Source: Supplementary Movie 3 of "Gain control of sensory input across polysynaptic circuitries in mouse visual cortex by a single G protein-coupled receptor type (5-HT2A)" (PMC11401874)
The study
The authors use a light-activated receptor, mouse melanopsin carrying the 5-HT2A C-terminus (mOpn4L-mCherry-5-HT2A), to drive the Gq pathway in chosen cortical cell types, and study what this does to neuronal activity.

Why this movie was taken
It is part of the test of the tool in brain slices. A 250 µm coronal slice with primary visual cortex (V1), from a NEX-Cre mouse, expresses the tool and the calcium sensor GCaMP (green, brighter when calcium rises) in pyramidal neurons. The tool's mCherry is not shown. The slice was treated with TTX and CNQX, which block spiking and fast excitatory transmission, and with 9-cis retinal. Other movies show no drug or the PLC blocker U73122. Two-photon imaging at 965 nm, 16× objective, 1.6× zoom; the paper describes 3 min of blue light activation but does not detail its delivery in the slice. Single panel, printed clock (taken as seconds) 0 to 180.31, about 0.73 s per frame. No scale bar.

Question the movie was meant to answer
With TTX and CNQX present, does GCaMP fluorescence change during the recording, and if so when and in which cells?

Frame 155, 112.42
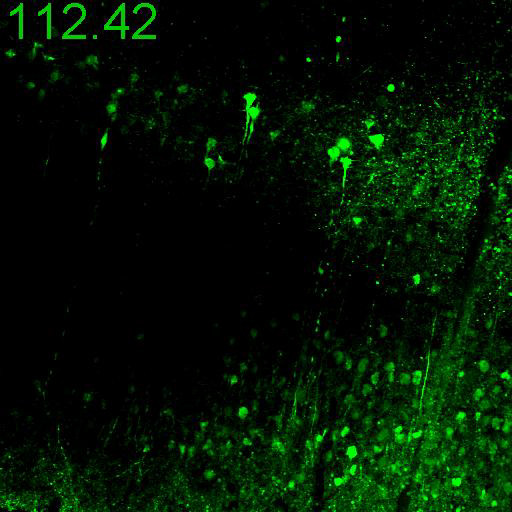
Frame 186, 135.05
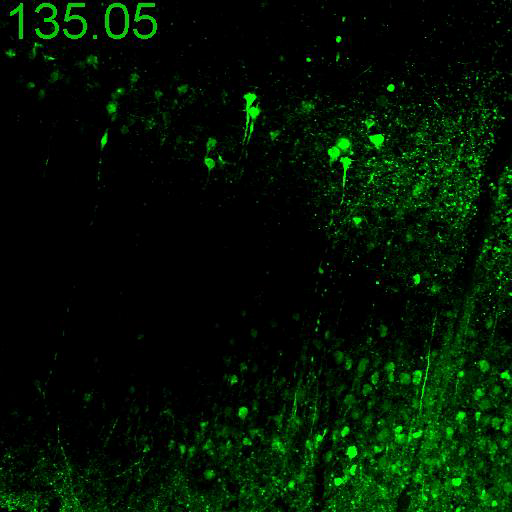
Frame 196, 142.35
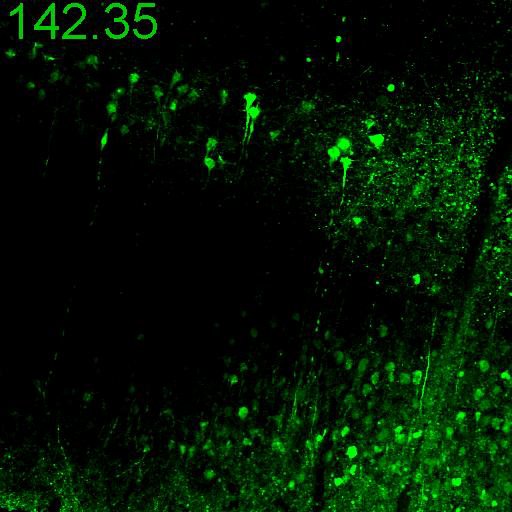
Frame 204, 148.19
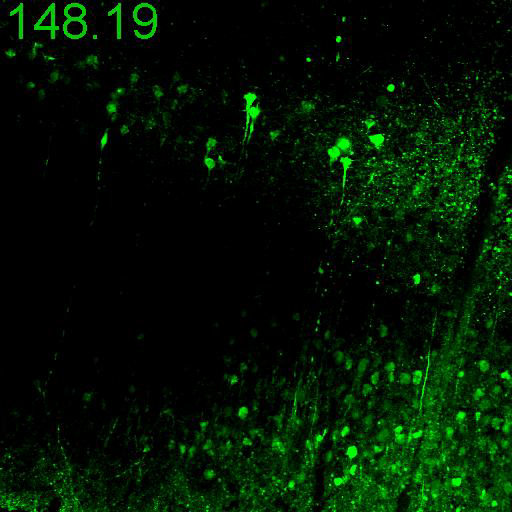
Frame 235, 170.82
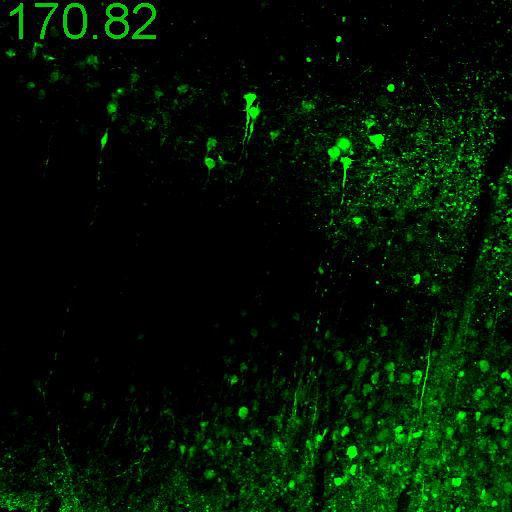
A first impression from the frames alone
Neighbouring pyramidal neurons raise calcium together near 142 s despite TTX and CNQX. Seen: cells at rest at 140.89 begin to brighten at 141.62. By 142.35 five somata peak together, with thin processes and several weaker partners, and most fade within about 5 s. The spindle-shaped cell, the long-dendrite pair and the dense band stay steady, which argues against a light or focus artefact. Known: sodium spikes and AMPA/kainate transmission should be blocked, so the usual synchronising routes are closed. NMDA receptors, calcium channels, GABA receptors, gap junctions and glia remain available. Inference: astrocytic glutamate acting on NMDA receptors, a local potassium or transmitter pulse, or calcium spikes made easier by Gq-driven KV7 closure could align the cells. The background does not predict a late, local, synchronous event.

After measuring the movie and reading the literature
Neighbouring cortical cells flash together despite blocking drugs
In one mouse cortex slice treated with drugs meant to stop spikes and fast excitatory signals, six neighbouring neurons and several weaker partners lit up with calcium within about one and a half seconds, once, at 142 s. Similar local flashes occur in a movie without those drugs, so an incomplete block is at least as likely as an unusual kind of coupling.

The cause of this event cannot be tested with what exists: there is no check of the drug block, no voltage, no glial signal and no second TTX+CNQX movie. What can be tested is whether the cells lit up together, and they did. Six of 39 candidate spots in the sparse band leave rest between frames 194 and 195 and peak at frame 196, by 24 to 166 times their own noise; weaker spots bring the total to as many as 16, some of them processes. None of 344 candidates elsewhere joins, the image does not move, and the unsaturated dense band stays flat. Eleven onsets coincide where shuffling gives at most four. Five of the six cells halve within three seconds; one stays up far longer.

The cells are not perfectly simultaneous. The four leftmost spots are the last four to rise, about a second late, but this was noticed afterwards and depends on the threshold. I had also thought that the late responders were cells that missed the first light response. Counted over all 39 spots, that fails, and I drop it.

The drug-free 'Control_End' movie shows similar local flashes at frames 72 and 160, with decays that I cannot tell apart from this one. With CNQX at only 1 µM, NMDA receptors open, and a drug incubation whose continuation during recording is not made clear, I favour a burst escaping an incomplete block, at slightly under even odds. Against it, onsets are more spread out than in those two control flashes, although not more than in a third, and working TTX should stop spikes. Synchrony that resists TTX, through calcium spikes and glial glutamate or potassium, is the main rival. Gap junctions are less likely, since recorded coupled pyramidal cells lay within 5 µm of each other. Store release is not excluded: no onset appeared with U73122 added, in a movie where test flashes were readily found, but that was another field.

The authors' mean TTX/CNQX trace in Fig. 1h has a sharp peak just after 140 s and a smaller one near 94 s, both uncommented, at the times seen here. Extended Data Fig. 1 classes late activity as spontaneous. Synchronous TTX-resistant calcium activity tied to a Gq-linked receptor is already known in striatum. The result is a real event of a known kind, useful mainly as a warning that cells in this slice may not have been isolated from one another.

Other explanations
1. TTX-resistant synchrony (about 37%): calcium spikes eased by Gq signalling and aligned by glial glutamate on NMDA receptors, or by potassium. For: routes left open; wider onset spread than in two control clusters; synchronous astrocyte-driven currents in neighbouring neurons are known. Against: a similar flash occurs without drugs; 1 mM Mg limits NMDA receptors; the patch, some 15 soma diameters wide, exceeds one astrocyte territory (inference, no scale bar). Gap junctions specifically are weak: recorded coupled pyramidal pairs lay 0–5 µm apart and were extremely rare.
2. PLC/IP3 store release passed between cells (about 13%). For: 0 of 409 onsets with U73122 added to TTX+CNQX, in a movie where such flashes were detectable. Against: that is another field and one movie; rises take about a frame and five of six cells decay in seconds, unlike the plateaus of tens of seconds in I, J, K and M.
3. Motion, focus, light or splice artefact (under 3%): zero shift, flat unsaturated dense band.
4. Chance coincidence (under 2%): 11 onsets against a shuffle maximum of 4.

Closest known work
Nearest opened: PMC3893197 (passages). Striatal slices; calcium transients synchronous across putative neurons and astrocytes in 1 µM TTX (31±18% of putative neurons joined a synchronous peak), persisting in 10 µM CNQX + 50 µM AP5 and needing mGluR5–IP3. Same: multicellular synchrony under TTX with a Gq-linked receptor. Differs: striatum, native receptor, median durations of 14–18 s against seconds, many events. Left as new: one brief event of this kind in visual cortex with a light-driven Gq receptor, if the block held.
PMC10497838 (opened, passages): states that slow inward currents occur simultaneously in neighbouring forebrain neurons, citing Angulo 2004 and Fellin 2004 (not opened). Differs: currents, not a calcium event in a many-cell patch.
PMC2859939 (opened, passages): gap-junction coupling between neocortical pyramidal cells, 10 pairs, 0–5 µm apart, rare. It speaks against gap junctions across this patch.
PMC11401874 (source, opened): uncommented peak in Fig. 1h.

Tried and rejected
Motion, focus, global light change, repeated frames: rejected. Chance: rejected by shuffling. Whole-field event: rejected. Same instrument time in all movies: rejected, other events fall at different frames. My own claim that late responders are the early non-responders: tested on 39 spots and withdrawn (Fisher p 0.24–0.69, rho 0.01). Travelling wave: not established; significant at one threshold, borderline at another, not at the third, and rests on four dim spots. Decay as a discriminator from drug-free bursts: no difference found. Onset spread as a discriminator: wider than two control clusters but not than the third, so inconclusive. The U73122+TTX+CNQX movie as too bright to show events: rejected by adding test flashes, but it remains a different field.

